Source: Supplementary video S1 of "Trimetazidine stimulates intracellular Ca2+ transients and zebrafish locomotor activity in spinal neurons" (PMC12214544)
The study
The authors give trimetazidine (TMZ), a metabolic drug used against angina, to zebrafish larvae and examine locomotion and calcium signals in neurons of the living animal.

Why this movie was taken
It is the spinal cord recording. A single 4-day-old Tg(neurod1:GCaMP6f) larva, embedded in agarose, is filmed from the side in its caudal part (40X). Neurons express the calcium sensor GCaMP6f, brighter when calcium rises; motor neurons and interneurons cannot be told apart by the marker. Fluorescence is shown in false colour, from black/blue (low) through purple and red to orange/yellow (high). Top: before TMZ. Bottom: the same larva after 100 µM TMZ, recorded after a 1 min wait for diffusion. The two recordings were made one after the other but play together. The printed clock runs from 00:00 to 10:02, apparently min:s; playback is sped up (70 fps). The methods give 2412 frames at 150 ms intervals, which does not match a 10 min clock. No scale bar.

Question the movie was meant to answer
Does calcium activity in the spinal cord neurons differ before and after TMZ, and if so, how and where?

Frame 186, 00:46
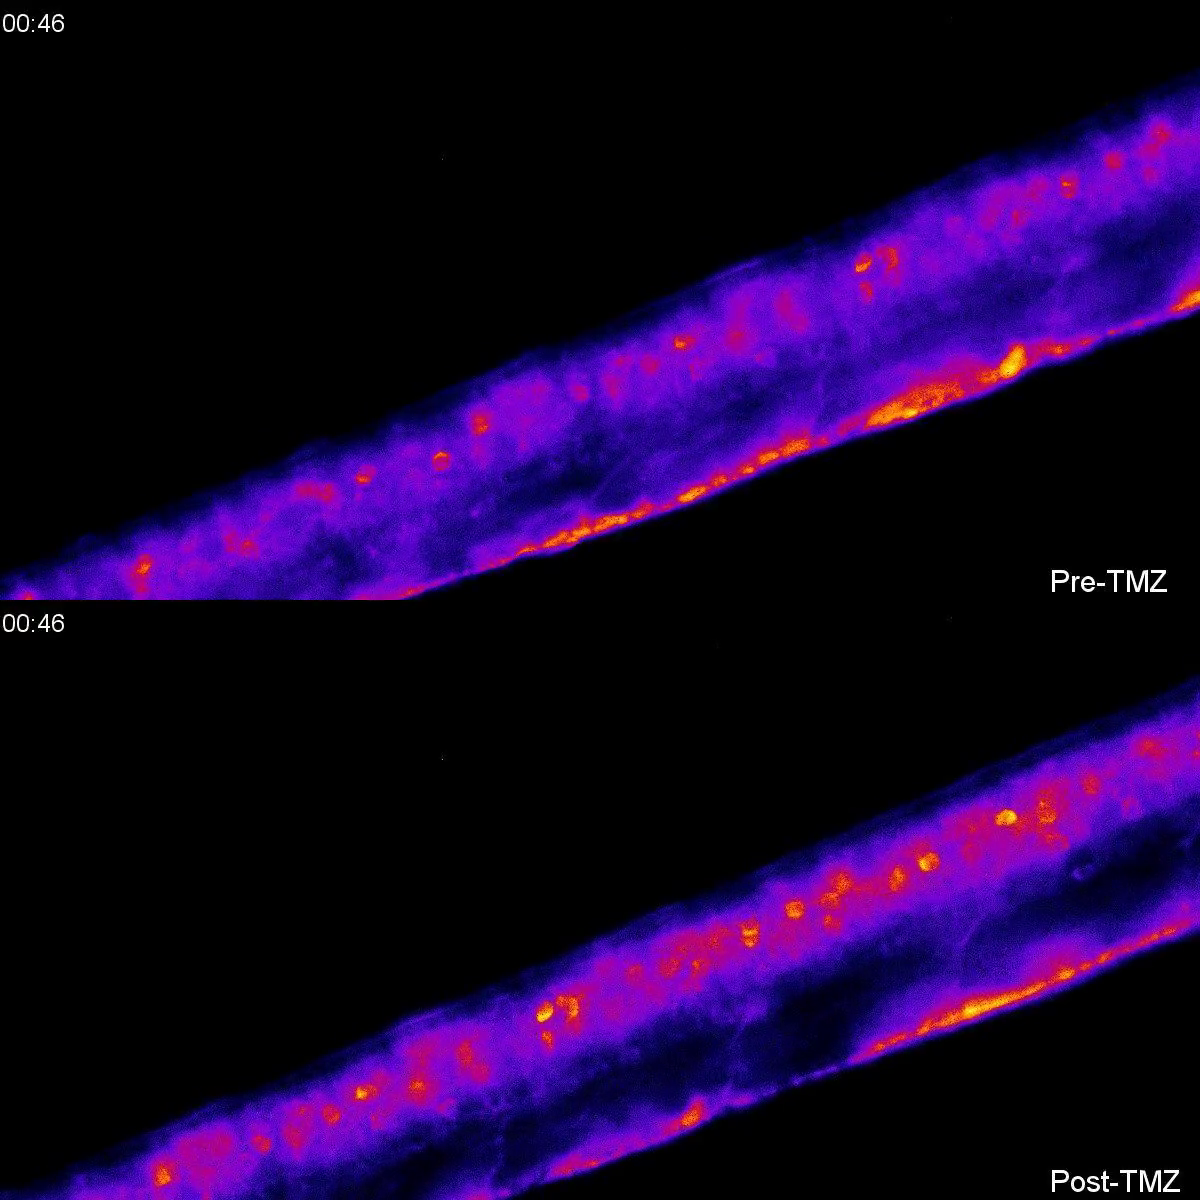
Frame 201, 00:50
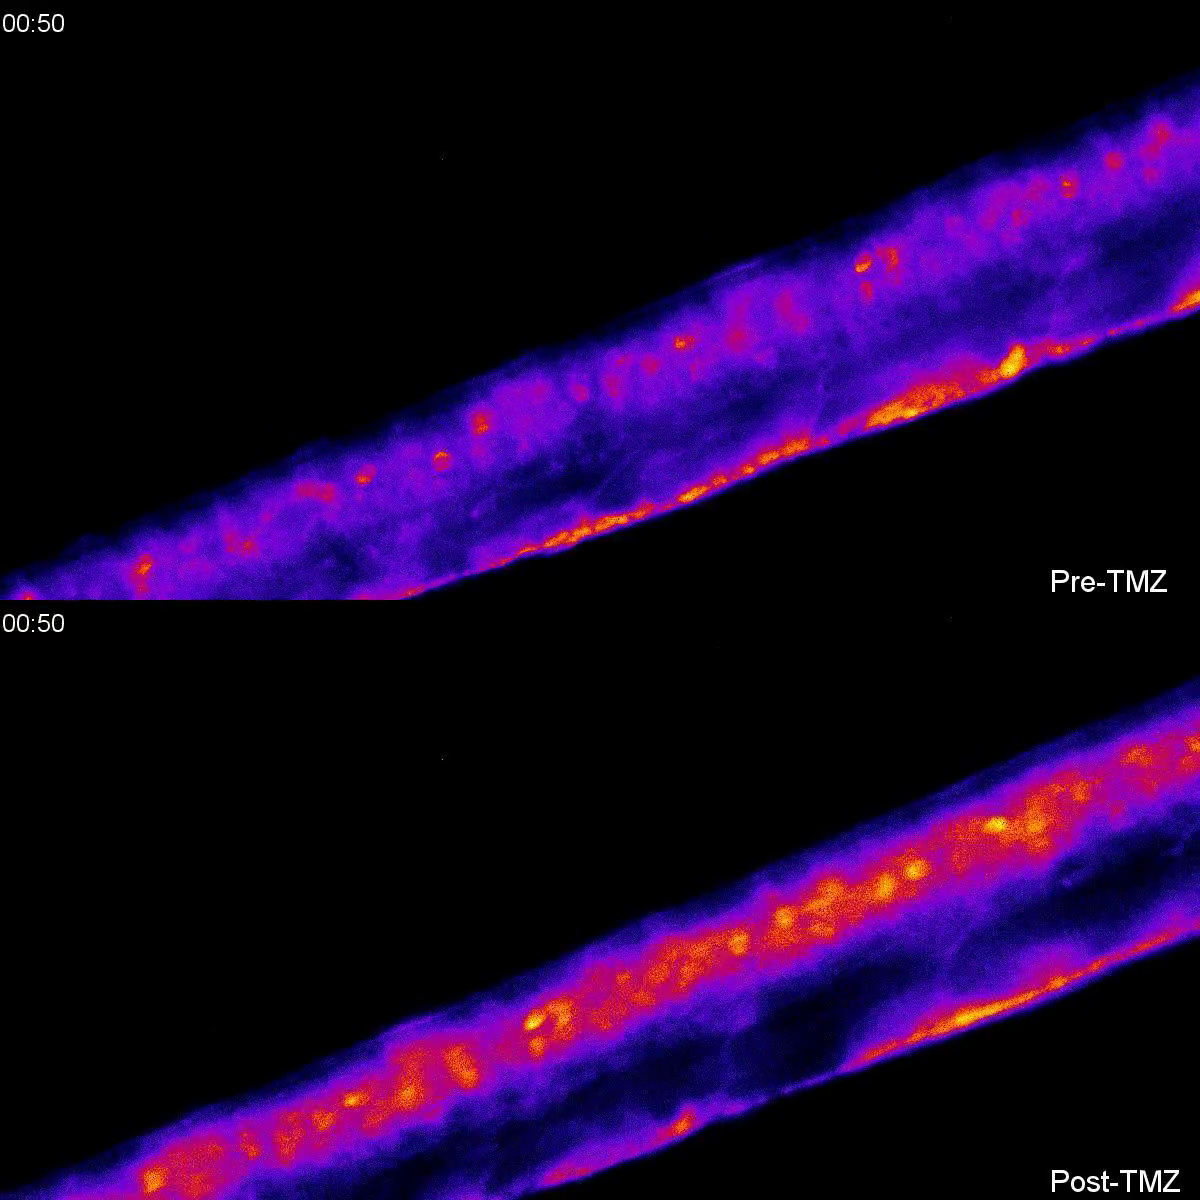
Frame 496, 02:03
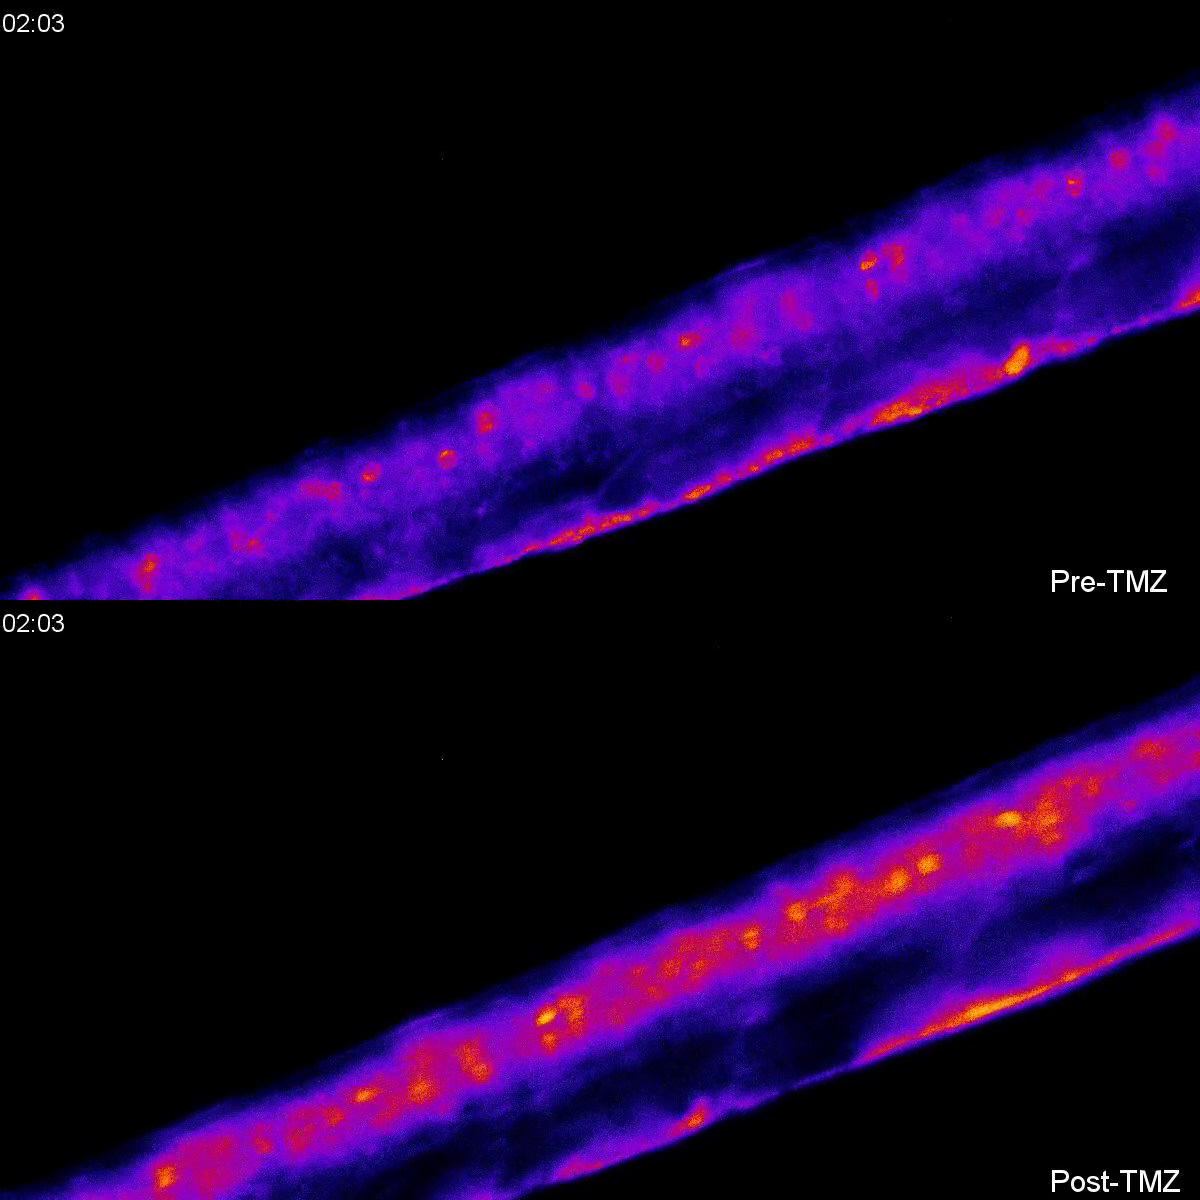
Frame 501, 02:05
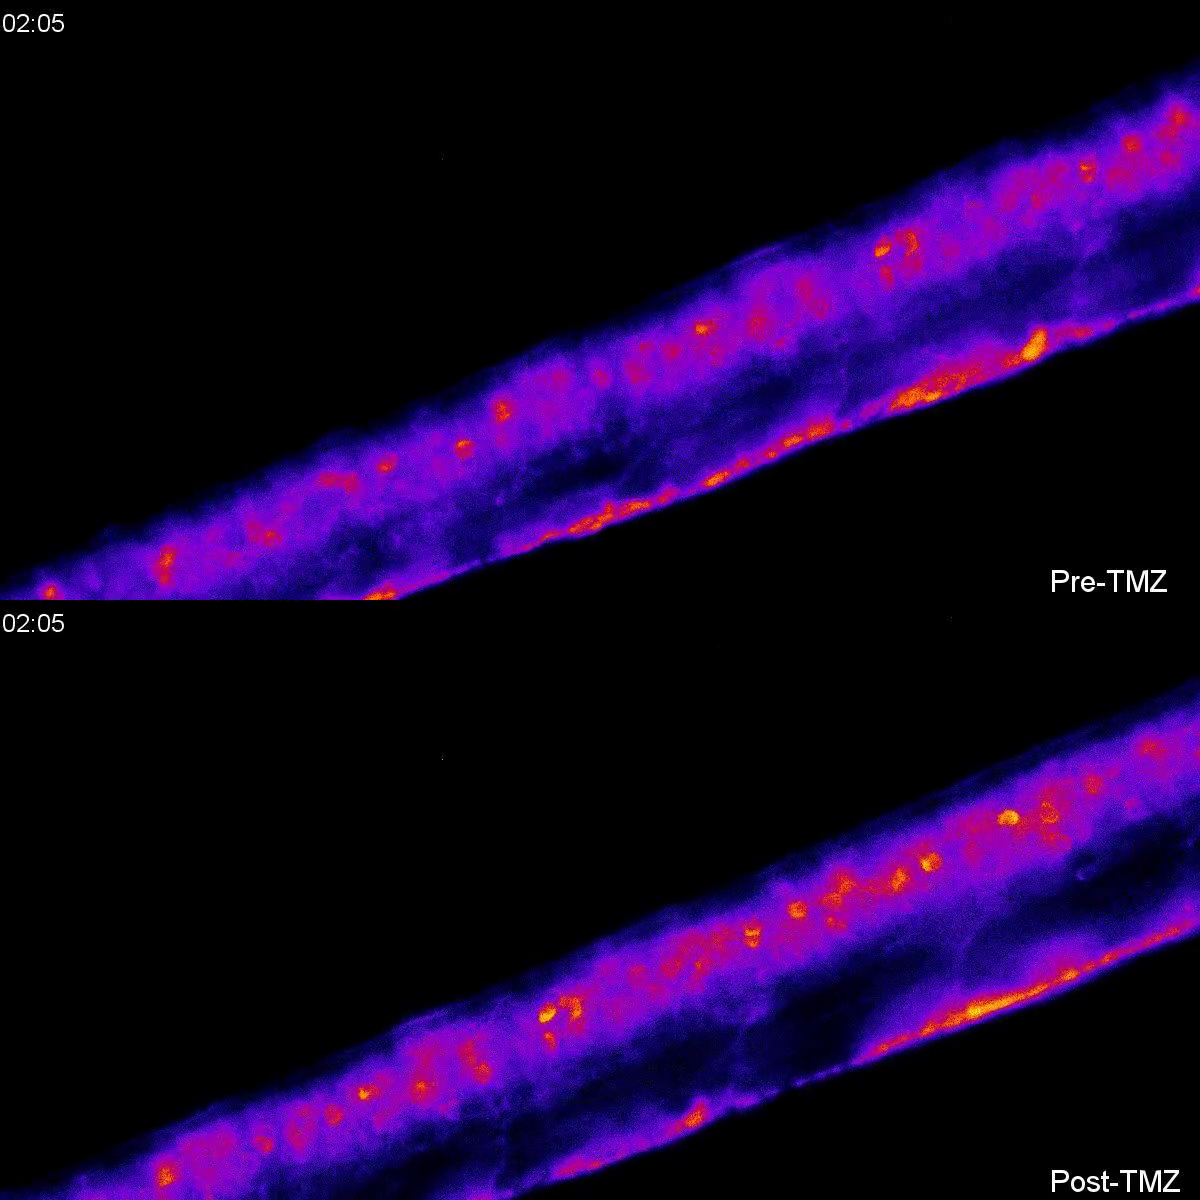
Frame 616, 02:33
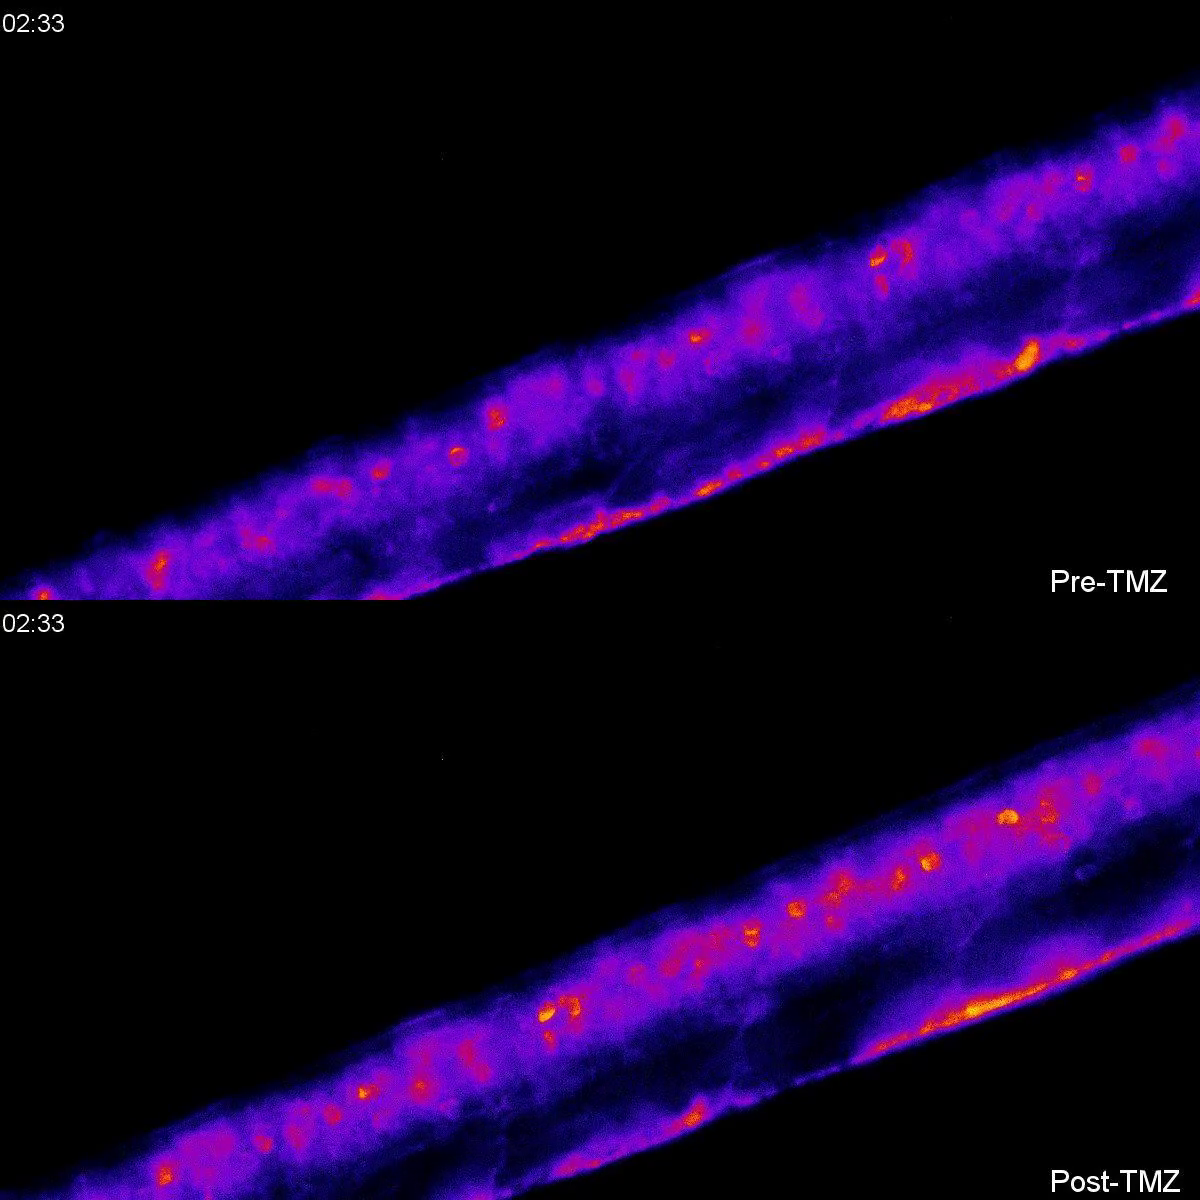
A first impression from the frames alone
A five-and-a-half-minute train of cord-wide bursts after TMZ, far more frequent than before. Seen in frames: about 46 synchronous rises between 0:12 and 5:42 while the ventral margin stays nearly constant, against six in the whole pre-TMZ recording. Inference: the swim network is recruited repeatedly by a shared drive, either descending from the brain or from raised excitability in the cord. An acute drug effect is possible, but arousal from solution change or handling, or a spontaneous bout, fits equally well in one larva recorded in fixed order.

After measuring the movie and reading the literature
Weak spinal bursts crowd together after the drug
In one fish larva given the drug, the whole visible spinal cord brightened weakly about 48 times in under six minutes with barely any body movement, increasingly close together, until one large burst with a strong movement, after which the cord was quiet for a minute and a half.

What cannot be tested comes first: one larva, fixed order, no vehicle exchange described, no nerve recording, and every fifth frame only. The cause of what follows stays open.

A 4-day-old larva held in agarose shows two quite different spinal records before and after trimetazidine. After recovering grey values and registering each panel, I counted 49 cord-wide rises of at least 5% after the drug, 46 of them before 5:45, against 6 before it. Injected 10% events were all recovered in the pre-drug trace. The first reader's count holds.

The train differs in kind from the earlier events. All 48 train events reach both ends of the visible cord; they are strongest ventrally (24% against 14% dorsally), while the ventral margin changes by 1%. As a group they come with sub-pixel twitches that scale with the calcium rise (rho 0.70), although only 31% exceed quiet noise one by one. The 6 pre-drug events and the 4 from 5:42 onward come with displacements of several pixels. The train grows denser, from 5 per minute to 10 in 41 s, up to a large event at 5:42, and 96 s of silence follow.

It is tempting to call this a build-up to a struggle. The count is against a rule: only 1 of 10 movement-coupled events follows a train. Shortening within runs also depends on threshold and on where runs are cut.

The simplest reading is a series of weak swim bouts during raised motor drive. In larvae of this age slow swims recruit mainly ventral motor neurons with small transients, and escapes recruit most of them with large ones (PMC5499942); embedded larvae make mostly slow bouts (PMC8966775). A seizure fits poorly, because the large event falls from 1.06 to 0.19 in one sample. Slight blur exists but would not raise the cord's mean light while the margin stays constant.

The paper already reports the main point: spinal event frequency rises after the drug in ten paired larvae (Fig. 2E). This larva is near the top of that range, so the movie overstates the typical effect. The paper does not discuss event classes, movement, density or silence. Its Fig. 2C, apparently another recording, shows small clusters before 3 of about 7 large spikes after the drug and faintly before 1 of 3 before it. The pattern may therefore not need the drug. The hindbrain movie goes the other way, 24 events before and 20 after.

The useful next step is to reanalyse the ten raw recordings for small-event rate before large events, with tail tracking and vehicle larvae.

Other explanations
1. Handling or solution-change arousal. For: recording starts about 1 min after drug addition, with no vehicle control described. Against: the event rate rises for over 5 min; small events in Fig. 2C start only at about 3.5 min. About 30% as the main cause.

2. Spontaneous fluctuation between motor states. For: one larva; the train stops by itself while the drug is still present. Against: the group frequency effect. About 25% as the main cause.

3. Seizure-like hyperexcitability. For: rising density, a large event, then silence. Against: the large event decays from 1.06 to 0.19 in one sample, unlike the sustained seizure in PMC6707163; large events mostly occur without a train. About 7%.

4. Motion or focus artefact. For: sharpness falls to 0.82 of its prior value in the cord and 0.95 at the margin, 7 of 35 somata darken, and amplitude follows displacement. Against: defocus would not raise mean light 10-30% along the whole cord while the margin changes 1%. Under 5%.

5. Display scaling, saturation or splices. Peak cord grey is 108/255, the margin is stable and the same-frame pre panel does not rise. Whether both panels share one display scale is unknown, so absolute dF/F and baseline comparisons between panels are uncertain; event counts are not.

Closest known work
PMC12214544 (source, opened): same movie and direction of effect; no event classes, movement or interval structure described.

PMC5499942 (nearest; opened, passages): 4 dpf spinal motor neurons with GCaMP6f; small, mainly ventral activity in spontaneous slow swims, large broad activity in escapes. Same two amplitude classes. Differs: motor-neuron specific, paralysed, no drug. Left as new here: only the dense, tightening run of weak events in one treated larva, ending with one large event and a 96 s silence.

PMC8966775 (opened, passages): embedded larvae make mainly slow swim bouts at unpredictable intervals; calcium follows successive bouts. Same ordinary bouts; the passages read describe no tightening run.

PMC6707163 (opened, passages): PTZ preictal activity, then generalized seizure in brain. Differs: sustained, brain-wide, convulsant.

PMC10545542 (abstract only): MLR stimulation gives graded forward locomotion; no such series in the abstract.

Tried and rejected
Build-up as the usual route to a large event: rejected, 1 of 10.
Movement or focus as the source of the rises: minor blur, not the cause.
Missed small events in pre: injection recovered 200/200; at 0.8% threshold only four extra events, all under 2%.
Amplitude tied to the preceding or following interval: none (rho -0.12 and 0.11).
Amplitude growing through the train: no (rho -0.19, p 0.20).
Strict repeating cycles: only partly robust.
The same train in brain or hindbrain movies: absent; the hindbrain larva has fewer post than pre events (20 vs 24), opposite to the paper's group result.
Rostro-caudal delay: not resolvable at this sampling.
The clock is uncertain (602 s printed vs 362 s from 150 ms x 2412), so rates may be 1.66 times higher; counts and order are unaffected.

